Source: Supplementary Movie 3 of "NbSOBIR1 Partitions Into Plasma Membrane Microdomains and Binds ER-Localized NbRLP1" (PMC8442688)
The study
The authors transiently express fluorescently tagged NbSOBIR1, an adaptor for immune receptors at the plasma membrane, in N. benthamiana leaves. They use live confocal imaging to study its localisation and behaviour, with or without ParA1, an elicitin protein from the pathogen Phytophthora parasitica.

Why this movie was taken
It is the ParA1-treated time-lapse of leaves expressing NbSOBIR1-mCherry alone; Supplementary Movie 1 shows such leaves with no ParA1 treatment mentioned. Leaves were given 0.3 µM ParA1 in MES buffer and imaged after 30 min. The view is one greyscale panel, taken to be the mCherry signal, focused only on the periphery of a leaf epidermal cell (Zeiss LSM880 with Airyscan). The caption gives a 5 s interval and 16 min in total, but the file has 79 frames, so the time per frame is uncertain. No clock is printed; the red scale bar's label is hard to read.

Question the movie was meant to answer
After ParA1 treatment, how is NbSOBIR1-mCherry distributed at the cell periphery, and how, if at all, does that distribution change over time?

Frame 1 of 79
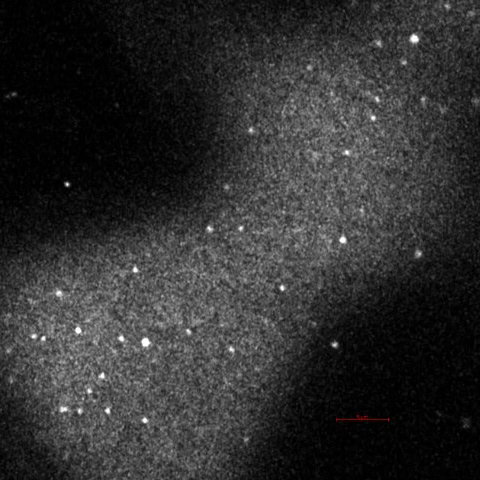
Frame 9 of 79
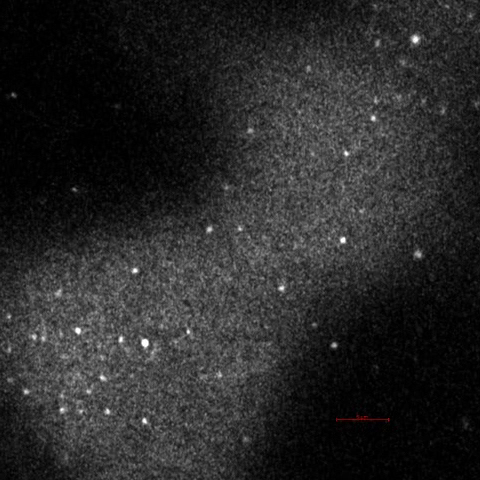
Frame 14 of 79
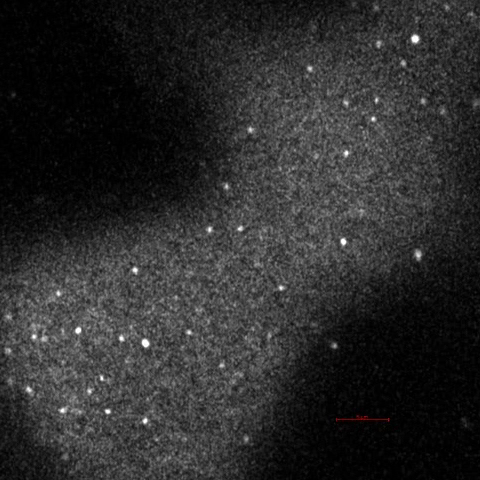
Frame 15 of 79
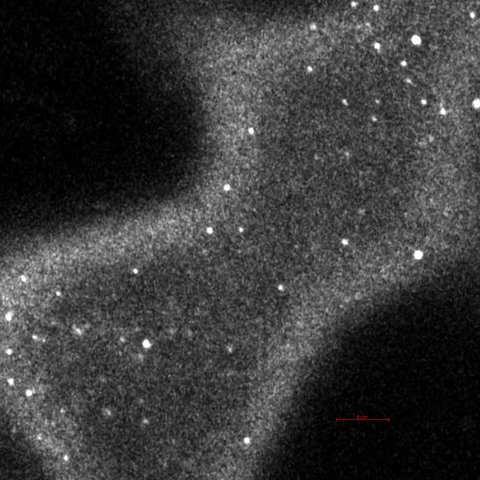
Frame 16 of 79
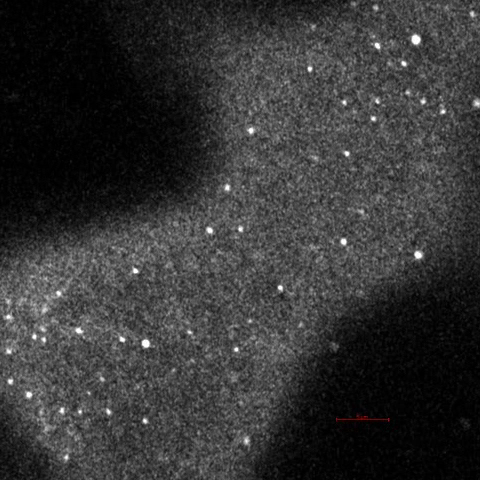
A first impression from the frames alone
NbSOBIR1 puncta are mostly anchored after ParA1, whereas the untreated cell has few puncta and most of them move. From the earlier notes: this cell has about 41 puncta with about 77% of positions still occupied five frames later, against about 7 puncta and 12% in the movie with no ParA1 mentioned. The cell co-expressing NbRLP1-GFP is intermediate. Seen in frames here: the brightest punctum in each lobe and many lesser ones persist from frame 1 to 79. Inference: elicitin perception could promote retention of receptor-bearing vesicles or clusters at the membrane, which would be a change in residence time rather than in bulk internalisation. One cell per condition, unmatched expression and focal depth, and unknown true frame interval prevent attribution to ParA1.

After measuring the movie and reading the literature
Immune-receptor spots stay put in a treated cell
In the one leaf cell filmed after treatment with a pathogen protein, most bright spots of the immune adaptor SOBIR1 keep their place for the whole recording, while the one untreated cell has few spots and nearly all of them move; the authors already say this of the same movie, and one cell of each cannot show that the treatment is the cause.

What cannot be tested comes first: there is one treated and one untreated cell, no frames before treatment, no buffer-infiltrated time-lapse and no membrane marker. The cause and mechanism are therefore untested.

What is seen is clear. SOBIR1 is an adaptor kinase that serves immune receptors at the plant cell surface. In the ParA1-treated cell a median of 43 puncta are detected per frame and 77% of positions are still occupied five frames later. In the untreated cell the figures are 10 and 12%, with chance near 1%. The treated cell has 36 positions occupied in at least half the frames, the untreated none. Three thresholds agree, false detections are rare, and artificial static spots of equal contrast were mostly recovered from the untreated movie. Spots at half that contrast would have been missed, and averaging reveals a few faint persistent spots in the untreated cell.

The mobile puncta are about equally dense in the two cells, 0.74 and 0.71 per 100 µm2, which suggests an added fixed population rather than slowed puncta. This weakens under a stricter definition of static, 0.97 against 0.75. Fading does not settle whether every fixed spot is mCherry, because the answer changes with the frames compared.

The other movies support it weakly. The ParA1 cell coexpressing NbRLP1 holds six positions for half its frames, and most of its detections are mobile; the coexpressing cell without ParA1 holds none, but its red channel shows an ER pattern.

Attribution to ParA1 is doubtful from this pair. The paper's buffer-treated cells average about 4 puncta per 100 µm2 and its untreated cells about 5, so the treated movie, at 3.5, is ordinary in number and the untreated movie, at 0.7, is sparse. Counting methods differ, but the pair exaggerates the paper's own less-than-two-fold effect.

The finding is in the source paper. Its text says of this movie that ParA1 gives more and larger microdomains 'which appeared more static', and that untreated microdomains are mobile with a small static portion. Fig. 6F gives about 24% mobile under ParA1, near the 21% here. No plot found compares mobility with and without ParA1. Supplementary Fig. 3 shows static microdomains moving inward, so retention instead of internalisation is not supported. For FLS2, one opened study finds that ligand reduces cluster displacement and another finds longer trajectories and shorter lifetimes.

The observation is real for these two cells, already reported, and of low novelty.

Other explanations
1. Cell-to-cell variation (expression, cluster number), not ParA1: about 40%. For: 1 cell each; Video 3 is brighter (72 v 48 grey levels, display scaling unknown); overlapping scatters in Fig. 6A; Video 1 is below the untreated range of Supplementary Fig. 2C. Against: population shift in Fig. 6A.

2. Infiltration or wounding rather than elicitin: about 20%, overlapping with 1. Fig. 6A has an MES control for number, none for mobility. Not testable in the movies.

3. Focal plane, Video 1 sampling streaming endosomes or Golgi under the membrane: about 15%. For: multi-lobed puncta on tracks. Against: 86% of Video 3's static spots survive a focus change. Depth was not matched or measured.

4. Autofluorescent or wall debris: about 10%. For: two static spots outside the cell mask; in two window pairs the spots fade less than the membrane. Against: in others they fade alike; spots crowd in the cell area; Video 1 has none. An uninfected control with the same settings is not supplied.

5. Detection, drift or frame interval as the whole cause: <5%. Against: spike-in, three thresholds, similar relative noise, few false positives. The interval is unknown, but 64% v 2% at lag 40 would need a very large difference.

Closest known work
Nearest: PMC8442688, the source (opened). Same movie, same statement. Left as new: only the number put on it for this pair (77% v 12% occupancy) and the static/mobile split.

PMC5383397 (opened): flg22 reduces lateral displacement of FLS2 clusters, with no effect on their lifetime. Same: ligand lowers mobility of an immune-receptor cluster. Differs: receptor, ligand, Arabidopsis, method and time scale.

PMC11268883 (opened): flg22 changes FLS2 diffusion, with longer trajectories, and shortens spot lifetime; opposite direction.

PMC4144778 and PMC5014163: cryptogein work in tobacco cells, seen in the search listing only, not opened.

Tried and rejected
Low sensitivity in Video 1: rejected at equal contrast (32 regions from 36 spiked spots), not excluded at half contrast (4).
False detections filling the mobile class: rejected as the main source (inverted-image rate 0.00 and 0.61 per frame).
Bleaching as proof that the static spots are mCherry: withdrawn; the result changes with the window pair.
Strict mobile parity: narrowed; fails at a 50% cut-off.
Drift: small in early frames. The large late shifts returned for Video 1 are taken as registration failures, since the cell outline in a check does not move.
Video 4 as one series: it is GFP, mCherry and merge joined end to end.
A check failed part-way and was rerun as a check.

